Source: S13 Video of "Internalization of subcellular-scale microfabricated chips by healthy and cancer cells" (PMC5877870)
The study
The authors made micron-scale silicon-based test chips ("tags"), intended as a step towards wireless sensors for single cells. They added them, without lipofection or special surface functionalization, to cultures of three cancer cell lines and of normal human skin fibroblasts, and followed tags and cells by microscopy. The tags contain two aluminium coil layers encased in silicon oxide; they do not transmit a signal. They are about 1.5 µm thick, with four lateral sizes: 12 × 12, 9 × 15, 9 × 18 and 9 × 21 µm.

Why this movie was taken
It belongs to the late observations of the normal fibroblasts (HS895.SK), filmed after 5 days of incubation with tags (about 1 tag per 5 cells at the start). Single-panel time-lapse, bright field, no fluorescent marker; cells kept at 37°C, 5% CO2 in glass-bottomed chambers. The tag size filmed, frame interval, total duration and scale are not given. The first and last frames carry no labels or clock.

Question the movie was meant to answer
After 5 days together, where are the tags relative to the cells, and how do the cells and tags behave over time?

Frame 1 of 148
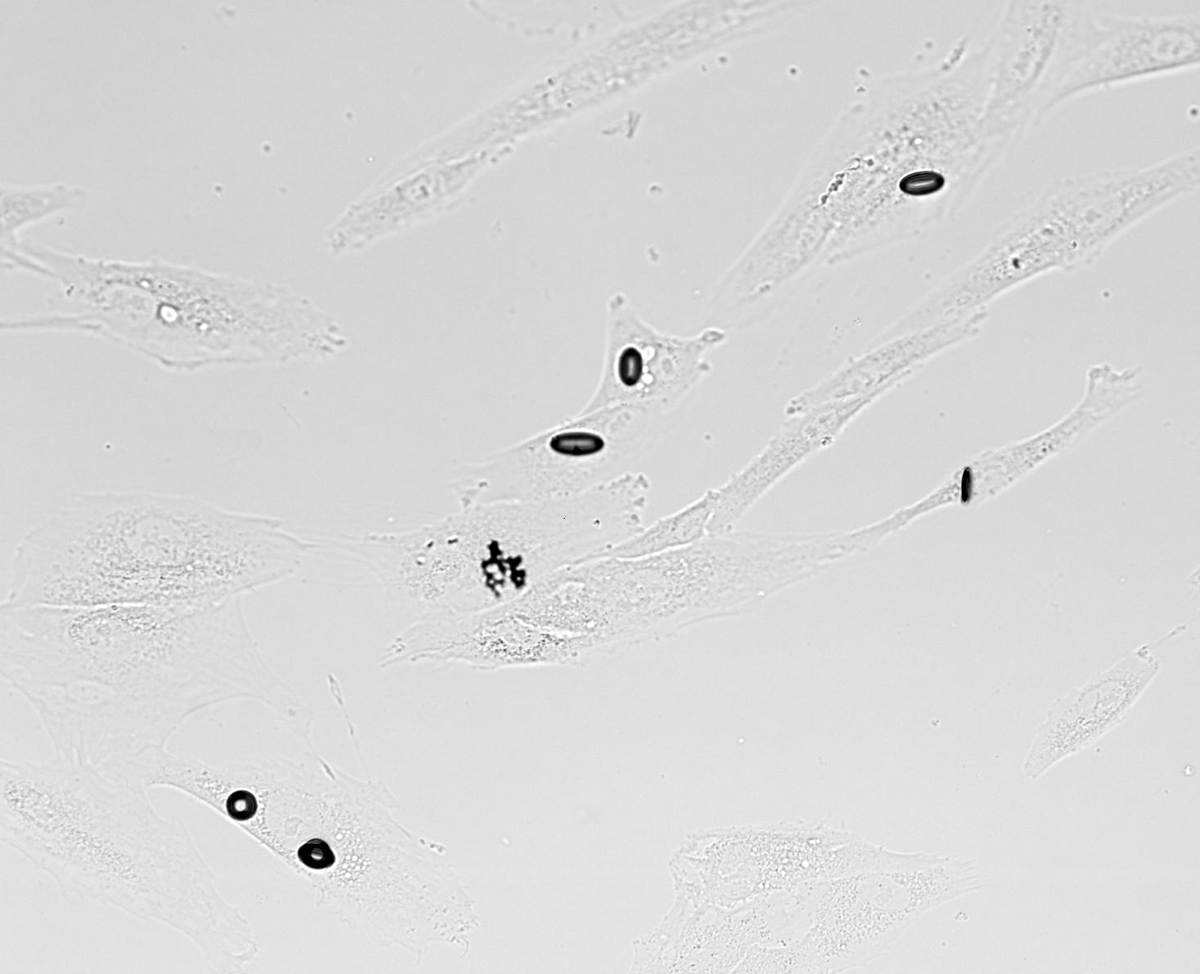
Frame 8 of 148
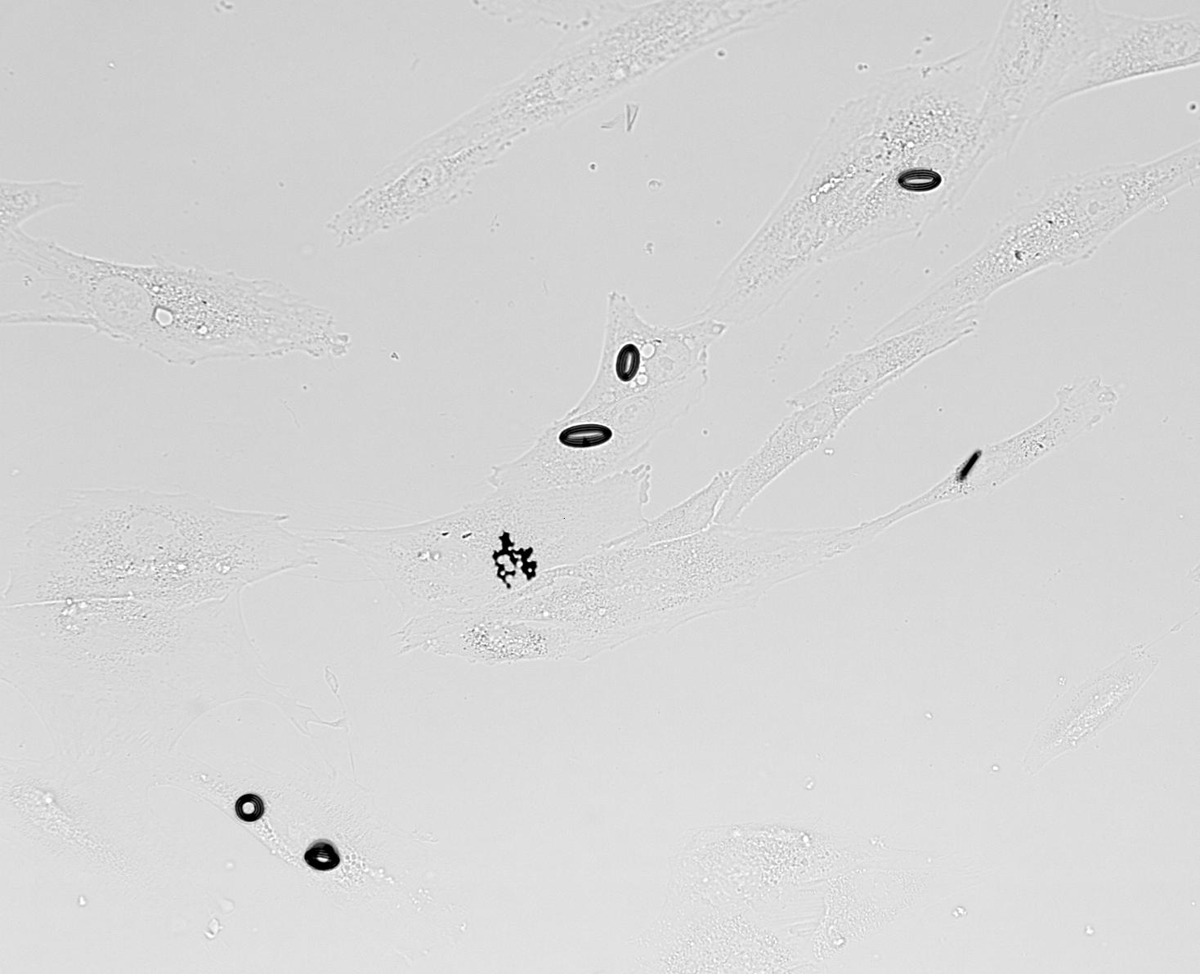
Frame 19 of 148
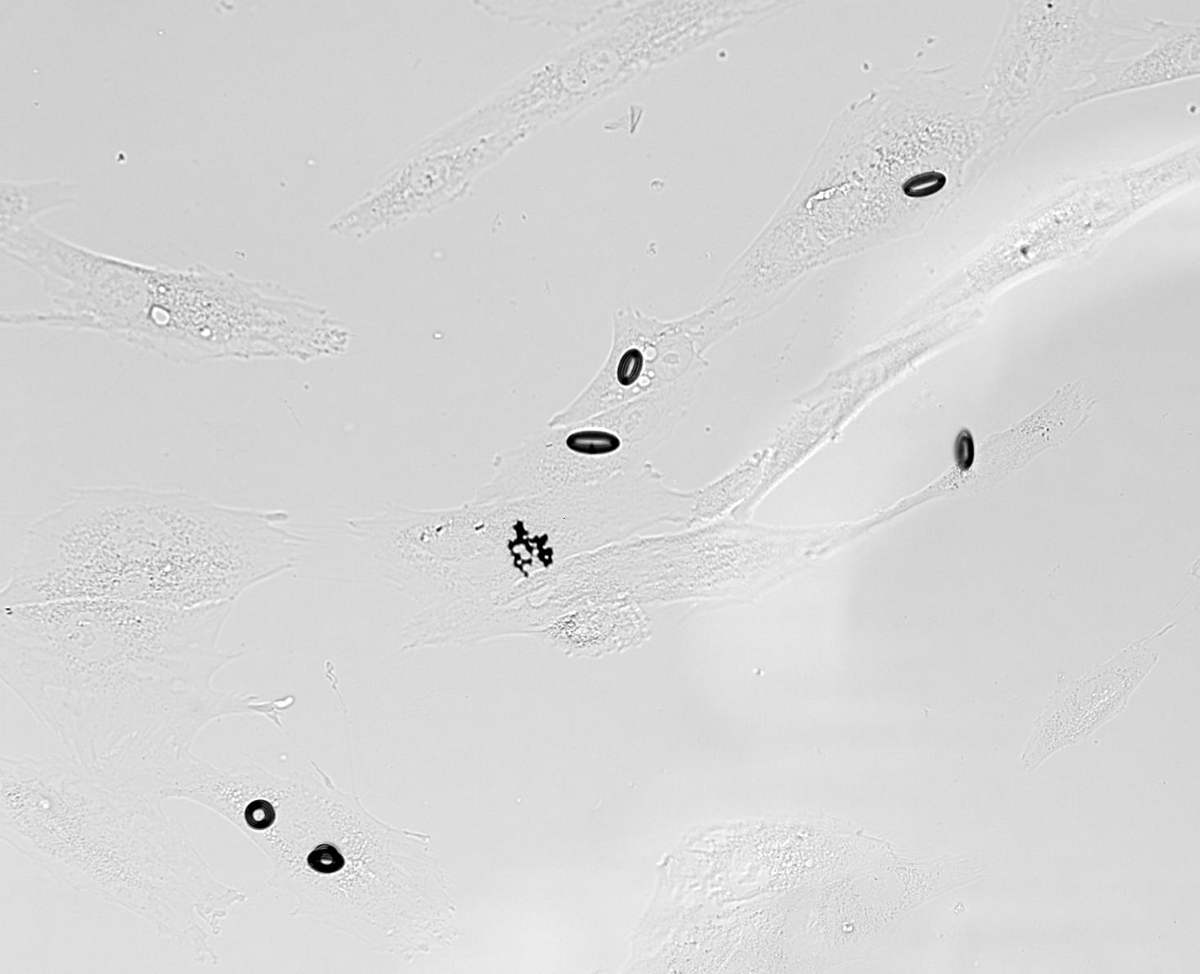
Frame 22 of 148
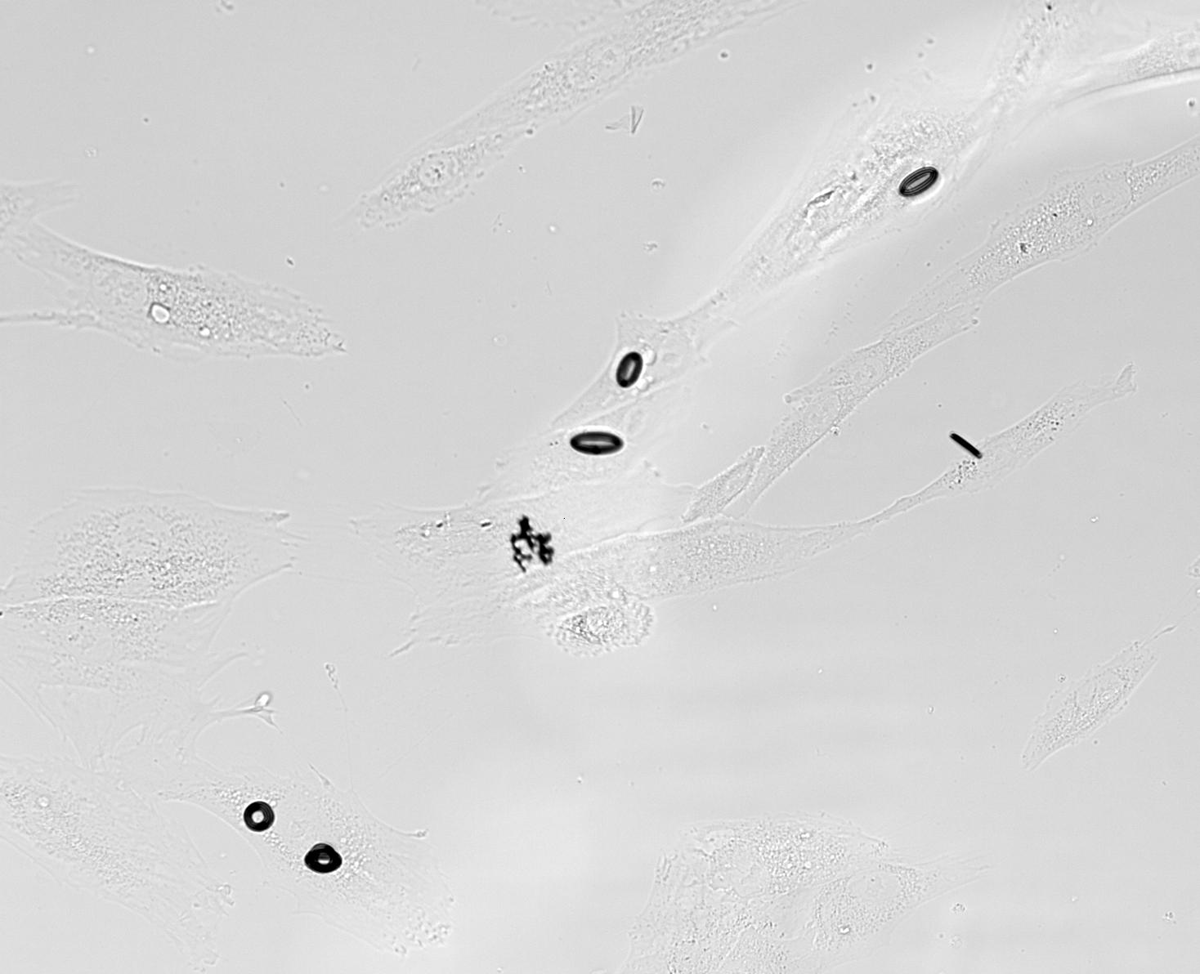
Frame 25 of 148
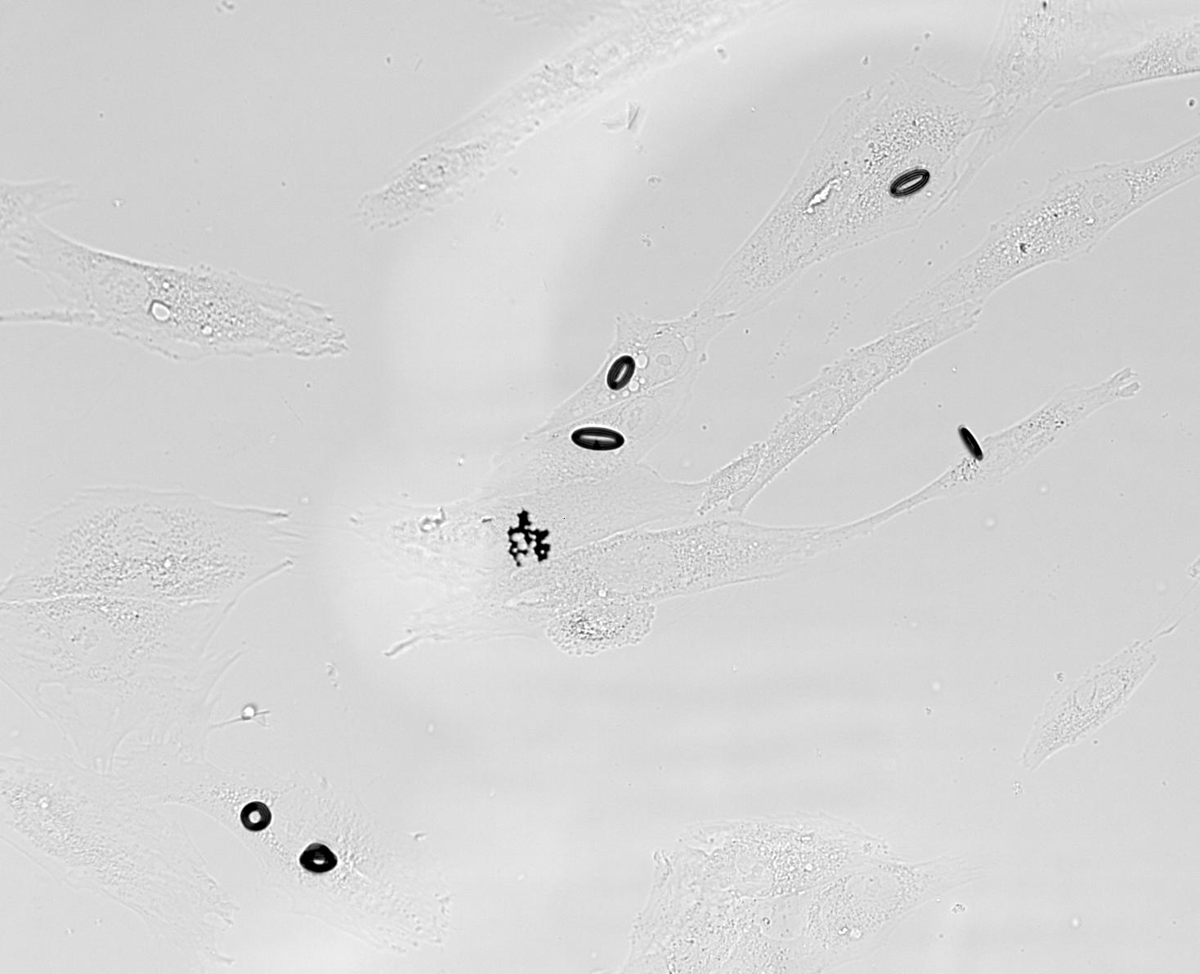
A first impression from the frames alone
An edge-held tag rocks for about 50 frames, survives host recoil, then drops onto the glass. Frames: the plate turns from edge-on to partly face-on and back. It pivots near one end at the granular neck, moves with its host when the rear strand parts (frames 30-31), loses contact at frames 50-51 and then lies flat and nearly still. Inference: a tag that looks cell-associated after 5 days can be a reversible, hinge-like surface attachment, so scoring tags within outlines as internalized could overcount uptake. A very tight membrane sleeve, or expulsion of an engulfed tag, would look similar at first.

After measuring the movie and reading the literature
Skin cell carries a chip, then drops it
In a film captioned as showing chips inside skin cells after five days, one of about six chip-like objects hangs off the edge of a fibroblast, tumbles for about 50 frames and is then left lying still on the glass, so this one chip was probably held only from outside for most of that time.

What cannot be tested comes first: this movie has no membrane marker or z-stack and does not show how the tag arrived. Whether membrane covered it, or it had been inside earlier, stays open.

S13 is captioned as showing tags inside fibroblasts after five days. One of about six tag-like objects, probably 9 x 15 um, behaves differently. For 50 frames it turns between edge-on and face-on; its projected width ranges from 7.5 to 23.4 px, with median steps of 4.1 px and turns of 16 degrees per frame. Three neighbouring tags step only 0.8-1.4 px and turn 1.1-1.5 degrees, so drift, focus and vibration do not explain it. In frames 1-11 it overlies the cell body; around frames 12-19 it moves to the margin and then projects over bare glass. It stays on while the rear strand retracts (frames 30-36). At frames 50-52 it separates, falls flat and nearly stops: 0.4 px steps, apart from a 5 px shift around frames 80-88.

Is it inside? In frames 20-42, except frame 31, the background around its distal end is as smooth as around the freed tag (about 1 against 1.2), while the proximal end sits in cell texture. No vacuole surrounds it, unlike most tags in S14 and S15, and no strand is visible after release. Against this, the early frames have cell texture all round, and a tag in S15 turns slowly without an obvious vacuole. The proposed hinge is not supported: both tips wander equally, so the contact slides or rolls.

The best comparison is S12, an early fibroblast movie. One of its two tags begins flat on glass outside the cell, turns edge-on, tumbles at the margin for about 15 frames and is left on the glass. Expulsion is therefore not needed to explain such a sequence. In S14 and S15, none of six tags released. In S9, an edge-on tag on a colon cancer cell is later engulfed. Release is thus 1 of about 12 tags at day 5: an uncommon event, not a rule.

The text and figures read do not describe it. The paper treats tags moving with cells as internalised and reports persistence. This event shows that moving with a cell was not enough for one tag. It does not show the published counts are wrong; they end at 72 h.

The general point is known: a HeLa study states that bright field cannot separate inside from outside and found 22-37% of chips partly internalised or membrane-adherent, and later work used quenching. What remains new is a live hold-and-release by a normal fibroblast, seen once here and once in S12.

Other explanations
(1) Late expulsion of an earlier engulfed tag (about 13%). For: the tag overlies the cell body in frames 1-11 (distal SD 4.9-7.6) and moves outward; earlier frames are missing. Against: no visible vacuole, unlike most day-5 tags in S14/S15, though this is weak, because the lower S15 tag turns within its cell outline without an obvious vacuole; the S12 tag came from outside.
(2) Tight membrane sleeve over the whole plate (about 6%). For: bright field cannot resolve it. Against: clean distal band, free tumbling, no retained strand seen.
(3) Stalled uptake with a partial cup at the proximal end. Compatible with the best explanation; S9 shows edge-on attachment leading to engulfment.
(4) Drift, focus or illumination artefact (under 1%). The bright band crosses at frames 13-30, but motion precedes and outlasts it and neighbouring tags do not show it.

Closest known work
Nearest, opened: PMC7279308, 3 um silicon chips in HeLa cells. It states that bright-field images could not unambiguously tell inside from outside, and finds 21.6-36.7% of chips partly internalised or adherent to the membrane and 59.2-74.8% inside. Same: the surface-bound class and the bright-field ambiguity. Different: fixed endpoint, smaller chips, lipofection, HeLa. What is left as new: one live hold-and-release of a larger plate by a normal fibroblast on day 5, plus one early in S12.
PMC11339096 (opened): silicon oxide microchips in macrophages; trypan blue quenching and imaging cytometry used because surface-bound chips confound counts. Same: the counting problem and its remedy. Different: no live hold-and-release in the passages read.
PMC11025115 (not opened): rod-like particles on giant vesicles range from surfing to full engulfment.
PMC11711226 (not opened): disc patches deliberately attached to neutrophils.

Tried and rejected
Fixed hinge at the granular neck: rejected, both tips wander equally. Drift/focus artefact: rejected by neighbouring tags. The first tracking crop cut the tag after frame 46; later numbers from a check are discarded for a check. The texture split is unreliable in frames 12, 43-46 and 51, and the glass reference box is unusable after about frame 46. In S12 the tracked tag is cut by the image border after frame 80; later stillness is judged by eye. In a check, two neighbour tracks merge with other objects after frame 52; only their frames 1-50 are used. Tags in S14/S15 turned 2-3 deg per frame with steps of 0.01-0.02 tag lengths, against about 0.1 here, but the S15 tag does rotate slowly over the movie, so rotation alone does not prove an outside position. S15 interval is 5 min; S13 has no clock, so its duration is unknown. Searches 26 and 27 for expulsion or carry-and-drop found nothing relevant, weak evidence as they match titles and abstracts only.

